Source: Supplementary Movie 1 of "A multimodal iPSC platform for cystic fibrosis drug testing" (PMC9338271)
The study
The authors turn human pluripotent stem cells from people with and without cystic fibrosis (CF) into airway epithelial cells, and adapt two assays of the CFTR anion channel to them: one on 3-D spheroids, one on flat air-liquid interface cultures.

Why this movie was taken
It is part of setting up the spheroid assay in cells with normal CFTR. Day 30 non-CF airway epithelial spheroids, grown in Matrigel, were given forskolin (5 µM in the text), which acts on adenylyl cyclase and so activates cAMP-dependent channels, including CFTR. The text cites the movie with line non-CF #2 (apparently the iPSC line BU1), but the movie description does not name the line. Single panel, transmitted light (brightfield in the methods), no fluorescent marker, 4x magnification. The description says one image every 15 min for 24 h, played faster than real time; the text says hourly, and the file holds more distinct frames than either gives, so the time per frame is unsure. No printed clock or scale bar.

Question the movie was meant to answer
Do the spheroids change after forskolin, over what time, and how much do they differ from one another?

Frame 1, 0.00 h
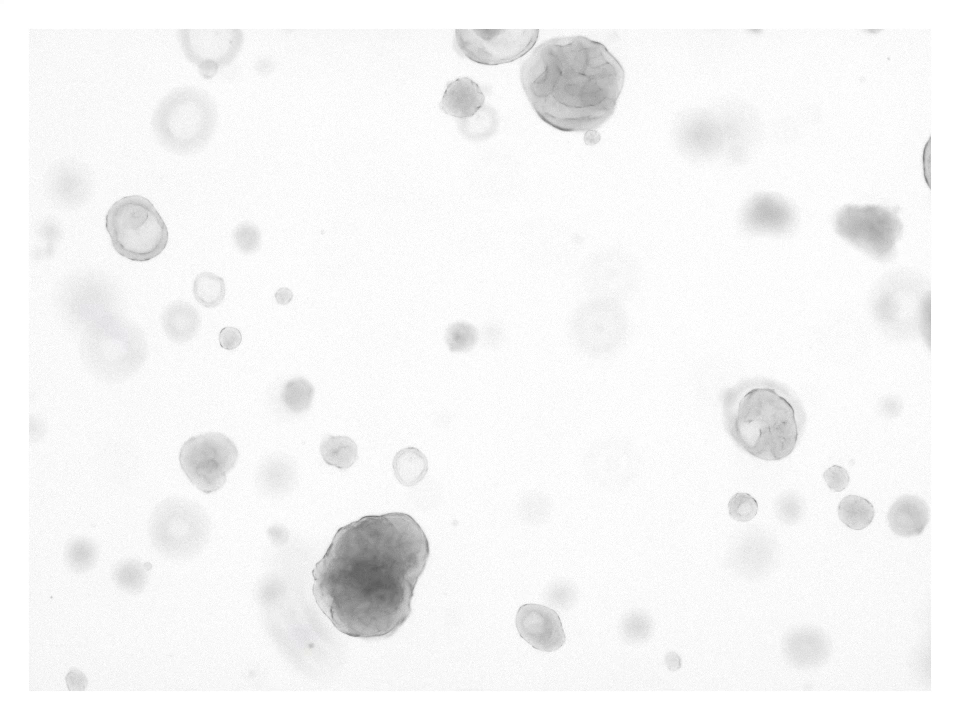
These spheroids are closed balls of iPSC-derived airway epithelium embedded in Matrigel, and each works as a sealed secretory unit. In epithelia of this kind the apical membrane usually faces the lumen, with tight junctions closing the wall. Forskolin should raise cAMP through adenylyl cyclase, and protein kinase A then opens CFTR. Chloride and bicarbonate leave apically, basolateral transporters such as NKCC1 replenish the chloride, and sodium and water follow, so trapped fluid should inflate the lumen and stretch the wall. Swelling therefore reads out net fluid secretion, to which CFTR is one contributor; without an inhibitor or CFTR-null control, this movie alone cannot assign it to CFTR.

At the start the population is already mixed. Some spheroids hold a clear lumen inside a distinct epithelial rim, so they have polarised and probably secrete at a basal rate. Others are small and dense, with little or no visible lumen. The largest are folded or lobed: one is crossed by creases, perhaps septa or infolded wall, and another is dark throughout, meaning thick tissue or luminal contents absorb and scatter the light. Folded wall could give slack for early expansion. Many spheroids lie at other depths in the gel, so their blurred outlines say little about wall structure.

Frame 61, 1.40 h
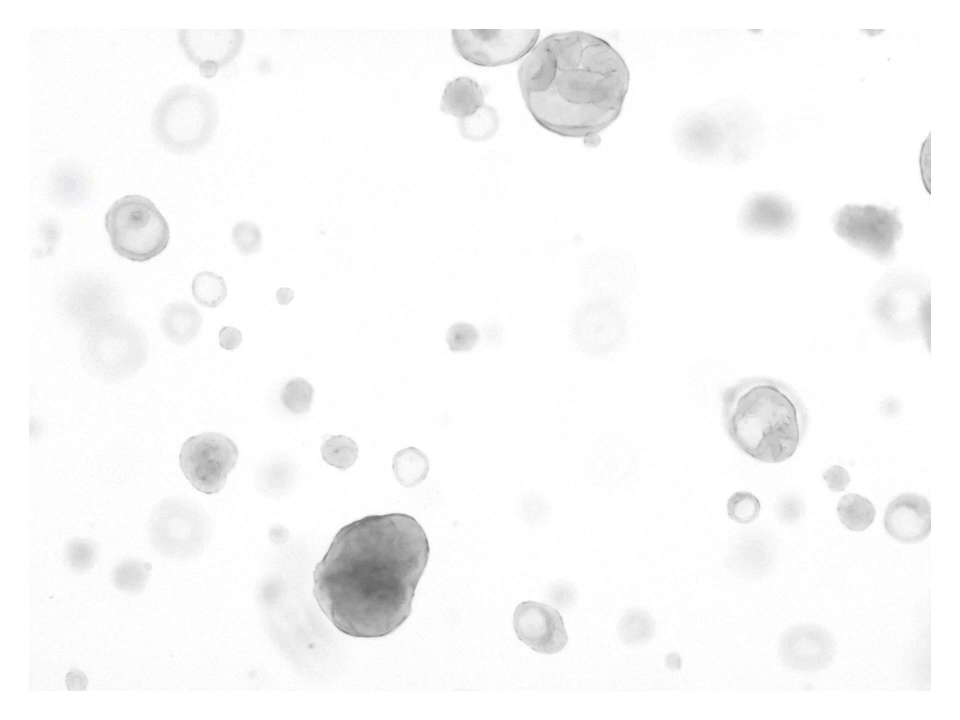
Net fluid secretion into the lumen is now probably outpacing absorption and leak in a subset of spheroids. The clearest responder is the large creased spheroid: its outline has rounded and widened by about a tenth, roughly a third more volume if it is near-spherical. Its interior folds have spread apart around paler spaces, supporting the idea that folded tissue supplies slack before the wall must stretch.

Near the right edge, a dense spheroid has opened a pale lumen inside a distinct rim over the second half of the interval, while growing. A small neighbour and a few others also show clearer lumens, so some compact spheroids probably had collapsed or narrow lumens ready to fill. Focus drift is a weaker explanation, since nearby spheroids kept their appearance.

Several compact spheroids barely changed, and the large dark one smoothed its edge with little growth. They may lack a connected lumen, secrete less, or be stiffer; size alone cannot distinguish these.

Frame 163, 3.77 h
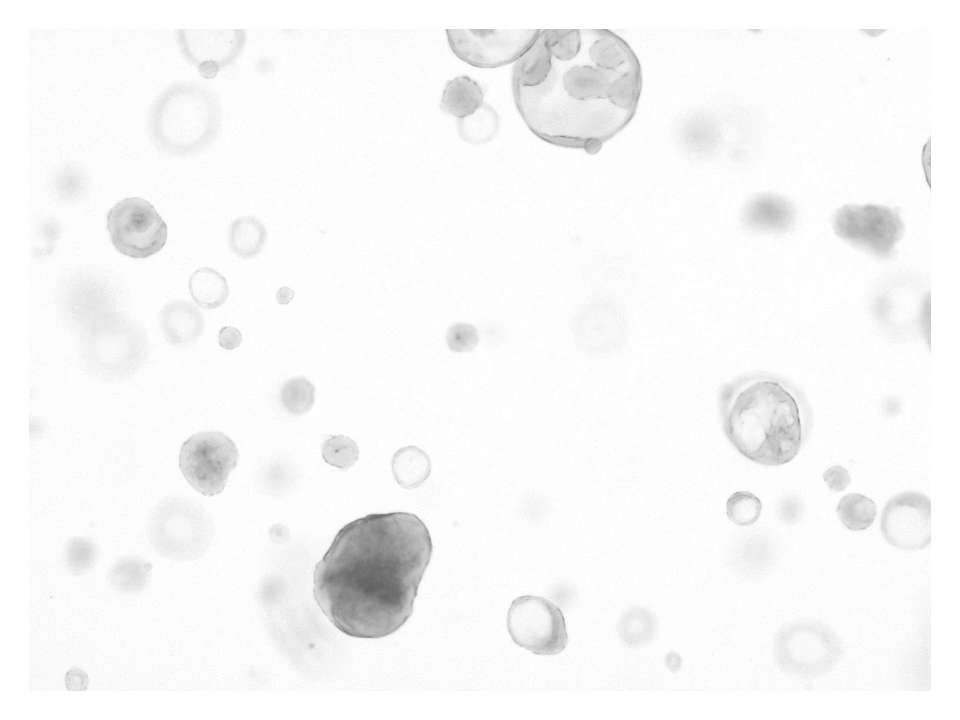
Fluid secretion continues in the responders with no plateau yet. The large creased spheroid widened steadily by about 20% more, roughly 70–80% in volume if near-spherical. Its creases have resolved into rounded tissue lobes, several against the wall, beside one broad clear lumen. That favours infolded or budding epithelium over complete septa, and the thin, smooth rim suggests the slack is running out and the wall is being stretched.

The two-part spheroid near the lower edge filled too: its lumen broadened and most of its wall thinned, leaving a thick crescent on one side, probably stiffer or multilayered tissue. A small spheroid on the left grew about 30% in diameter around an open lumen, so small size does not prevent a response.

Two spheroids failed to hold their fluid. The thick-walled one on the left shrank by about 7% in diameter and its lumen narrowed. A compact one beside the right-edge spheroid opened pale pockets by about 2.5 h and widened by about a tenth, then lost roughly half that gain within the next hour or so. Leak, absorption or wall contraction could explain either; the movie cannot separate them. Several other compact spheroids remain almost unchanged.

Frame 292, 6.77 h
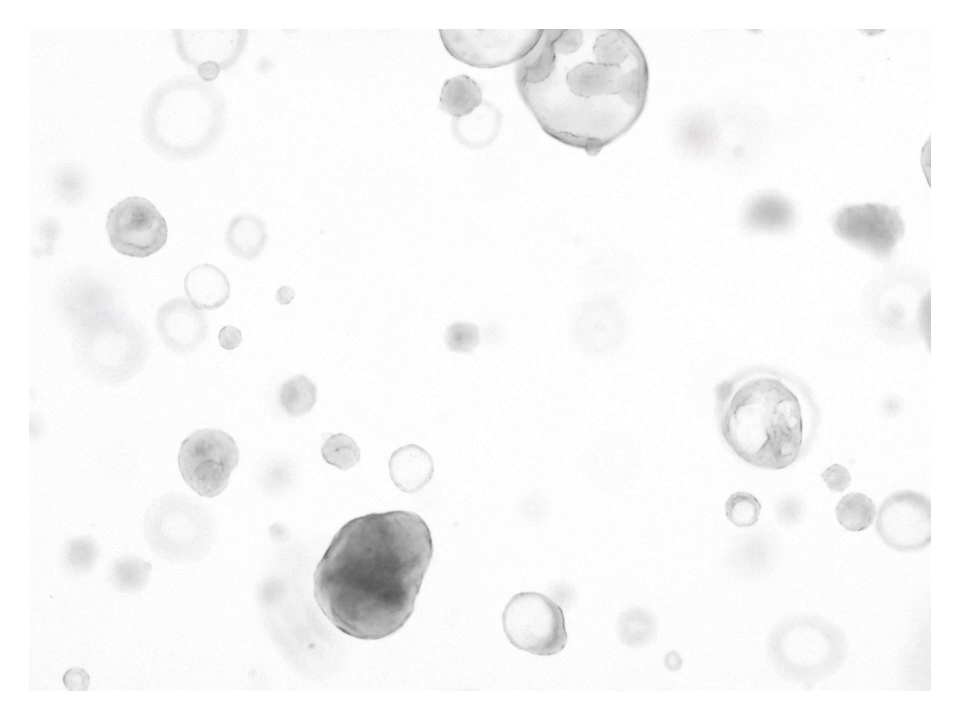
The large creased spheroid has been filling and then losing fluid. It widened by about a tenth until nearly 5.8 h without levelling off, then narrowed progressively over the last hour, giving up roughly 12% of its diameter and perhaps a third of its volume if near-spherical. One flank and the lower wall flattened most, and the lower wall is drawn to a point at the attached small spheroid, as a slackening wall held at an attachment would be. A loss spread over an hour suggests a sustained leak through the junctions or a small defect more than one sudden burst. Wall contraction squeezing fluid out is also possible, and no rupture is visible. Its lobes remain, with a wide lumen, so the collapse is partial.

Drug failure is unlikely, because other responders kept filling: two small thin-walled spheroids widened by roughly 12–18%, and the folded spheroid on the right opened more pale lumen. The thick-walled spheroid on the left stopped shrinking before 5 h and began to regain width, while several dense ones changed little.

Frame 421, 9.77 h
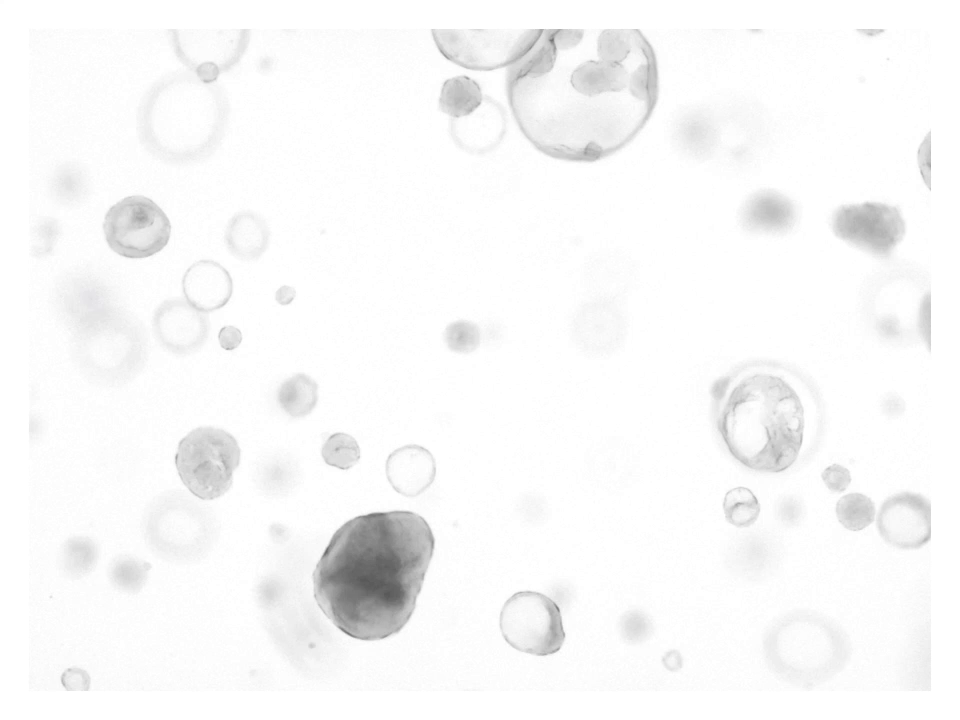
The large creased spheroid has refilled, so its wall must be holding fluid again and its cells are still secreting. Its shrinkage ended soon after the last frame, and it then widened steadily by about 20%, roughly 70–80% in volume if near-spherical, passing its earlier maximum. The slack point at the attached small spheroid rounded out. Steady refilling straight after the loss supports a leak that resealed, though no breach or repair is visible.

The thick-walled spheroid on the left grew by 6–7% and its lumen widened, so its earlier shrinkage was not a fixed inability to respond. The two small thin-walled spheroids widened by another tenth, while the two-part spheroid has nearly levelled off.

Elsewhere loss outpaced secretion. A small out-of-focus ring near the lower edge shrank into a dense body between about 7 and 8.5 h; its neighbours kept their blur, so its lumen probably collapsed. The lumenal spheroid at the right edge narrowed by about a tenth with a thicker rim, and the compact spheroid beside it lost, at about 8 h, a pale lumen it had only just regained. Spheroids probably fill and lose fluid on independent schedules, making single-time-point size an imperfect measure of secretion.

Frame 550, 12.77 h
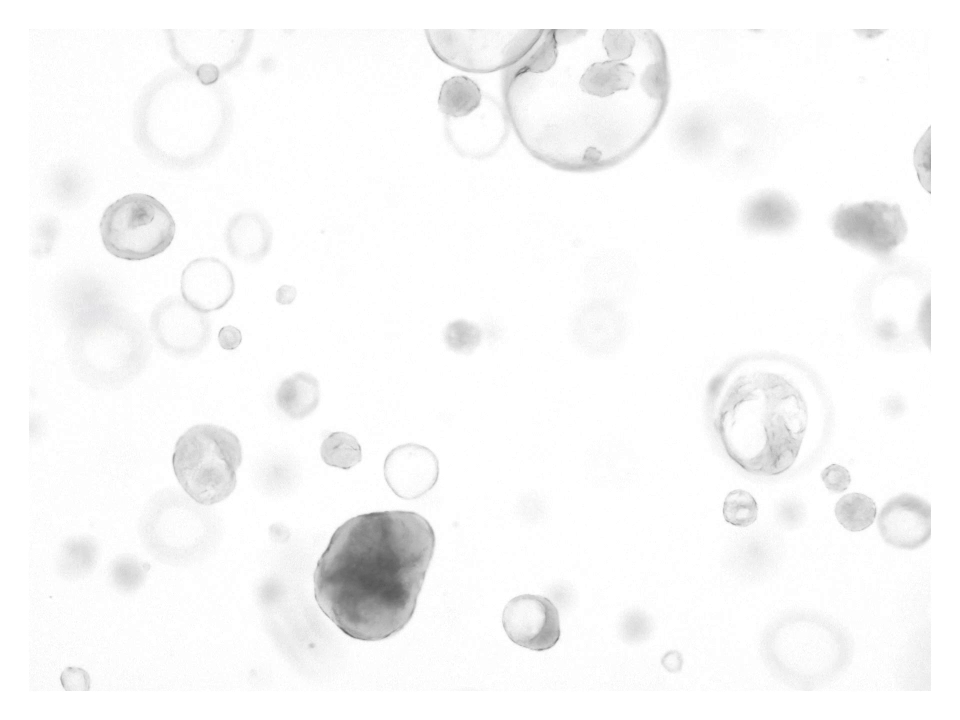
Secretion still exceeds loss in most lumen-bearing spheroids. The large creased spheroid has gained about 12% in diameter without another drop (roughly 40% in volume if near-spherical), so its wall still holds fluid. As it widened, its central lobe lost visible contact with the neighbouring lobes. Its rim has moved past the small attached body, which travelled outward only about half as far and now overlaps the interior. Because that body began outside the outline, it probably rests on the outer face of the wall above or below the widest level, rather than being tissue inside.

The thick-walled spheroid on the left widened by about 9% as its lumen opened and its wall thinned, so thick epithelium can respond late. The lobed, dense spheroid below it also enlarged by about a tenth, revealing paler compartments, and the small thin-walled pair grew by about a tenth.

The two-part spheroid instead lost about a tenth of its diameter: it began to shrink at about 10 h and accelerated after 12 h, as its lumen shrank and its thick crescent broadened. So gradual a loss suggests a progressive leak or net absorption, with recoil thickening the wall, though contraction remains possible. The dark spheroid gained paler margins without enlarging, perhaps through internal fluid redistribution.

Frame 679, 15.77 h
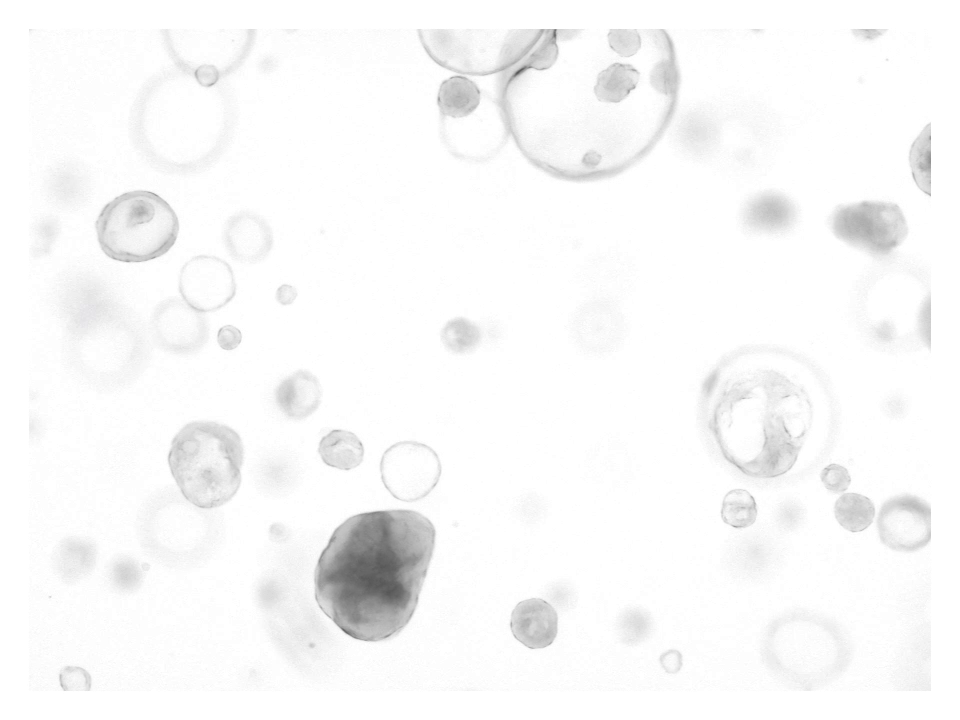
The two-part spheroid near the lower edge has lost nearly all its visible luminal fluid. Its lumen went on shrinking and was almost gone by about 14 h, ending a decline of roughly four hours, and the compact body that remains is about 11% narrower than at the last frame and a fifth narrower than at its peak (roughly half the peak volume if near-spherical). It has changed little over the last hour. The spread-out wall has gathered into thick tissue all round, as elastic recoil would produce. In pancreatic organoids, opening claudin-based junctions lets tracer into the lumen and then shrinks it (PMC12807866), so a persistent leak is plausible here; net absorption, or contraction expelling fluid through a weak junction, would look the same.

Elsewhere cells still secrete faster than fluid escapes. The folded spheroid on the right widened by about a tenth as its pale compartments enlarged, and the thick-walled and lobed spheroids on the left by about 9% each. A compact spheroid above the dark one opened a pale internal cleft and widened by about 8%. The large creased spheroid gained about 7% without a further loss, slower than before; rising wall tension or back-leak may be limiting it. Its detached-looking central lobe is rounding up. The dark spheroid is essentially unchanged. Response timing therefore remains very uneven within one culture.

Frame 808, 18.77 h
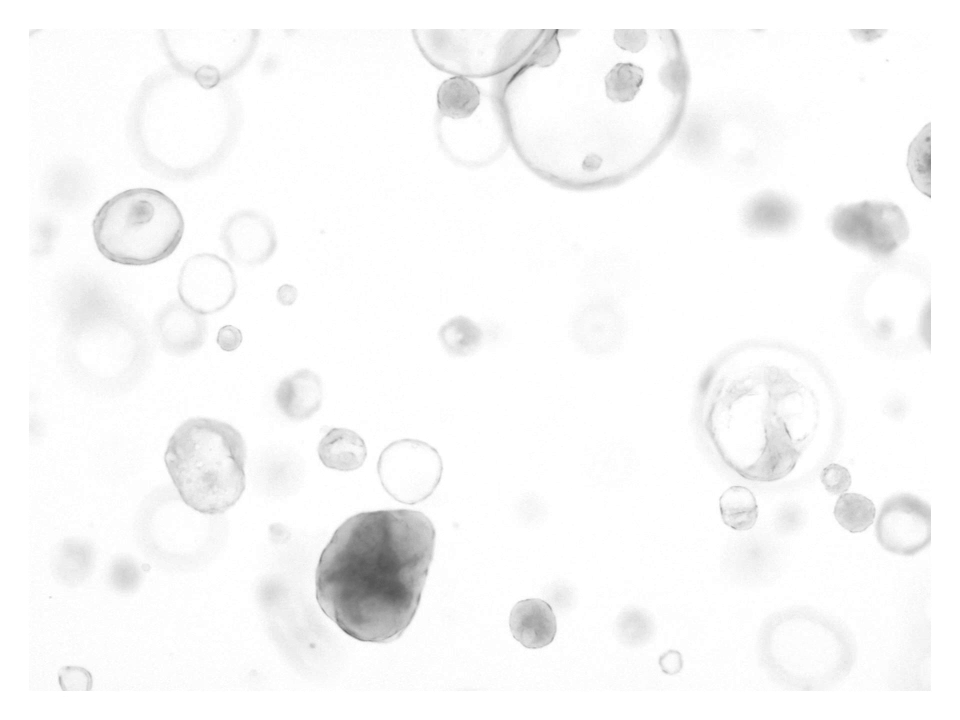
Net secretion into the lumen still exceeds loss late in the response, and no large spheroid lost fluid. The large creased spheroid widened gradually by about 5%, slower again, consistent with rising tension or back-leak nearly balancing secretion. The lobe nearest its expanding side shifted with that wall, suggesting it is attached there.

Thicker-walled spheroids are still catching up. The one on the left widened by nearly a tenth as its rim thinned, and the lobed one below grew by a similar amount. The folded spheroid on the right also expanded, stretching the tissue between its pale compartments into a narrower bridge. Just below it, a small spheroid whose first lumen had shrunk earlier widened by about 15% as a second pale chamber beside it enlarged, so a spheroid that has lost fluid can fill again through another compartment. The compact spheroid above the dark one widened by about 7% as its internal cleft became a clear lumen.

The collapsed two-part spheroid has not regained its size, unlike the large one after its loss; only a small pale pocket has appeared near one edge. Its wall is probably still leaky or its secretion impaired. Both small thin-walled spheroids grew by about 6%. The dark spheroid remains unchanged.

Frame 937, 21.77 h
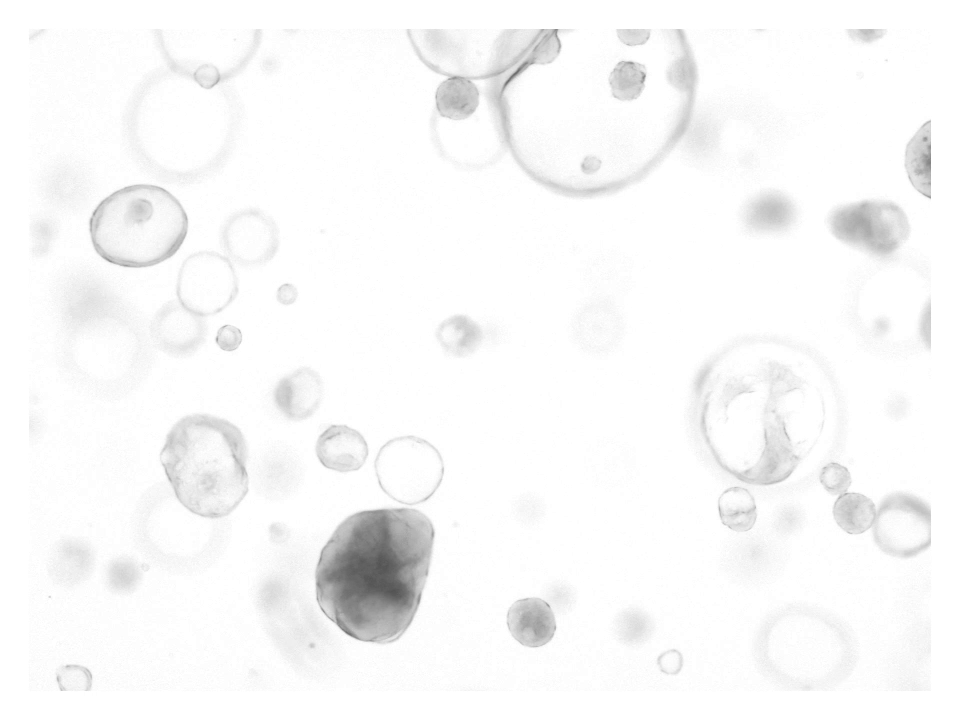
Secretion still outpaces leak and absorption nearly a day into recording, so these spheroids have not reached a common plateau. The large creased spheroid widened by about another 5% without venting, similar to the previous interval, so secretion and loss are not yet balanced. Most of its advance is away from the spheroid pressed against its upper side, which is also swelling; their contact probably limits expansion there.

The thick-walled and lobed spheroids on the left each widened by 7–8%, gaining perhaps a quarter in volume if near-spherical, while the first one's rim thinned further. The folded spheroid on the right and both small thin-walled spheroids grew by several percent. The compact spheroid above the dark one rounded up by about 7% and its lumen broadened further. The compact spheroid beside the right-edge one opened a broad pale lumen from about 19.5 h and widened by about 6%. It had opened and lost smaller lumens before, so its secretion was never absent; this time it is retaining the fluid.

The collapsed two-part spheroid holds only a small pale pocket without gaining size, and the dark one kept its size.

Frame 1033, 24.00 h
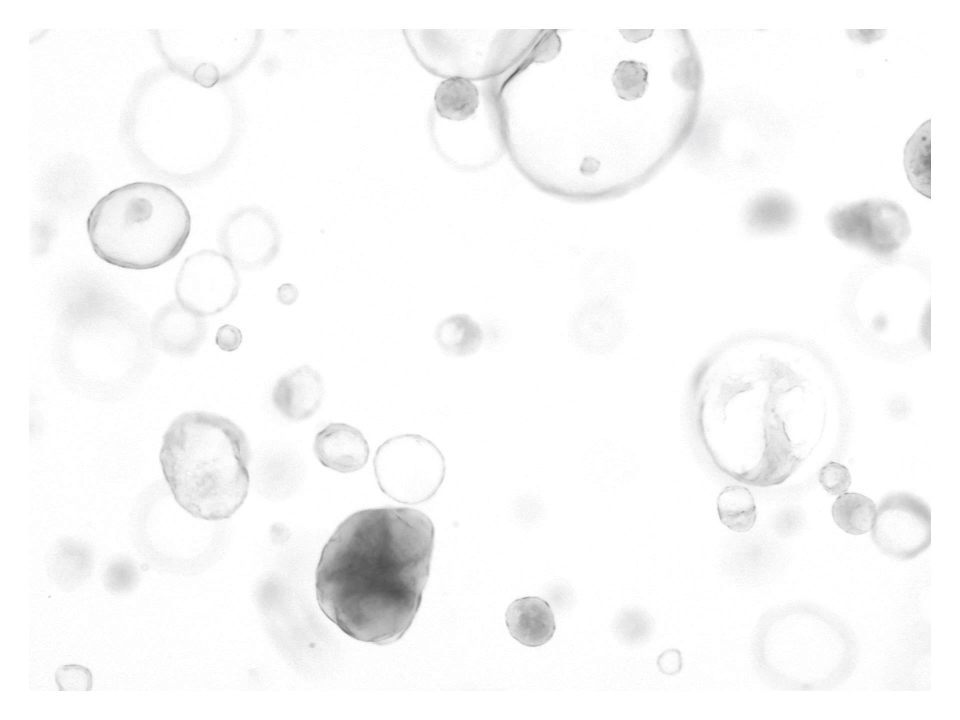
Lumenal spheroids are still secreting faster than they lose fluid as the recording ends, so forskolin's effect, together with any basal secretion, reaches no common plateau within the day. The large creased spheroid widened steadily by about 4%, close to its recent hourly rate allowing for this shorter interval, and no large spheroid visibly vented.

The thick-walled spheroid on the left is still growing fastest, by about 5–6% (perhaps 15–20% in volume if near-spherical). The lobed spheroid, the folded one on the right and the small thin-walled one above the dark spheroid gained roughly 3–5%, while the other thin-walled one gained only about 1%. The compact late responder near the dark spheroid enlarged by about 5%.

The dark spheroid and the collapsed two-part one kept their size, and the latter's small pale pocket faded, so it still cannot accumulate much fluid. Response thus probably depends on having a fillable lumen and a wall that holds pressure as well as on channel activity. Without untreated or CFTR-blocked spheroids, CFTR's share remains unresolved.

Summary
The spheroids are closed airway epithelia whose lumens inflate when secretion exceeds absorption and leak. Forskolin should raise cAMP and open CFTR, so that anions leave apically and sodium and water follow. The large creased spheroid began to widen after about half an hour, and by 1.40 h several smaller ones were enlarging. By 3.77 h the large one's folds had separated into lobes around a clear lumen and its rim had smoothed, so unfolding probably supplied slack before the wall stretched.

Filling was not continuous everywhere. The large spheroid lost perhaps a third of its volume over about an hour, from roughly 5.8 to 6.9 h, then refilled past its earlier size by 9.77 h. The two-part spheroid filled until about 9–10 h, then shrank over some four hours; its main lumen was almost gone by about 14 h and never recovered. The thick-walled spheroid on the left narrowed from about 1.4 to 4.7 h, then expanded for the rest of the movie. Many lumenal spheroids were still growing at 24 h, while the dark one had barely enlarged. Size therefore records secretion history, wall mechanics and fluid loss together.

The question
The movie answers it partly. Spheroids clearly swell: change is visible by 1.40 h, obvious at 3.77 h and unfinished at 24 h, although the uncertain frame interval makes these times approximate. Comparing 0 and 24 h, the large spheroid and the small thin-walled pair roughly doubled in diameter (about seven- to eightfold in volume if near-spherical). The lobed one grew about 1.7-fold, the thick-walled one about 1.5-fold, the dark one by only about 3%, and the two-part one ended near its starting size. The 9.77, 12.77 and 15.77 h frames show its collapse. Heterogeneity is therefore clear. In other iPSC-derived airway organoids, healthy ones swelled about 2.5-fold in forskolin while CF-mutant ones hardly swelled (PMC10094586), so a large CFTR share is likely; without vehicle or CFTR-blocked spheroids this movie cannot measure it.

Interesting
First, fluid loss was common, gradual and had different outcomes. The large spheroid refilled, the right-edge one shrank and slowly recovered, a compact one beside it opened and lost small lumens repeatedly before filling late, and the two-part one never refilled. Losses lasting about one to four hours fit a junctional leak or net absorption better than a burst; opening claudin-based junctions does shrink lumens in pancreatic organoids (PMC12807866). I am confident of the size changes, but only moderately of leakage. Fluorescent dextran in the gel and labelled ZO-1 would show entry and junction failure; amiloride would test absorption through ENaC, and a myosin inhibitor would test contraction.

Second, some thick-walled or compact spheroids responded hours late. They may need to open or connect lumens, or have stiffer walls or weaker early secretion. The compact one that kept losing its lumens suggests that some secrete early but cannot yet hold fluid. The delay is clear, its cause uncertain. Tracking spheroids live, then staining them for CFTR and apical markers, with acute CFTR inhibition in parallel, would separate these.

Third, lobes persisted while the large spheroid's rim thinned; its central lobe separated from its neighbours and rounded up, and the folded spheroid's internal tissue stretched into a bridge. This could be stiffer or differently differentiated epithelium, or overlap in depth. I am fairly unsure. Confocal reconstruction with lineage, polarity and death markers would test it.

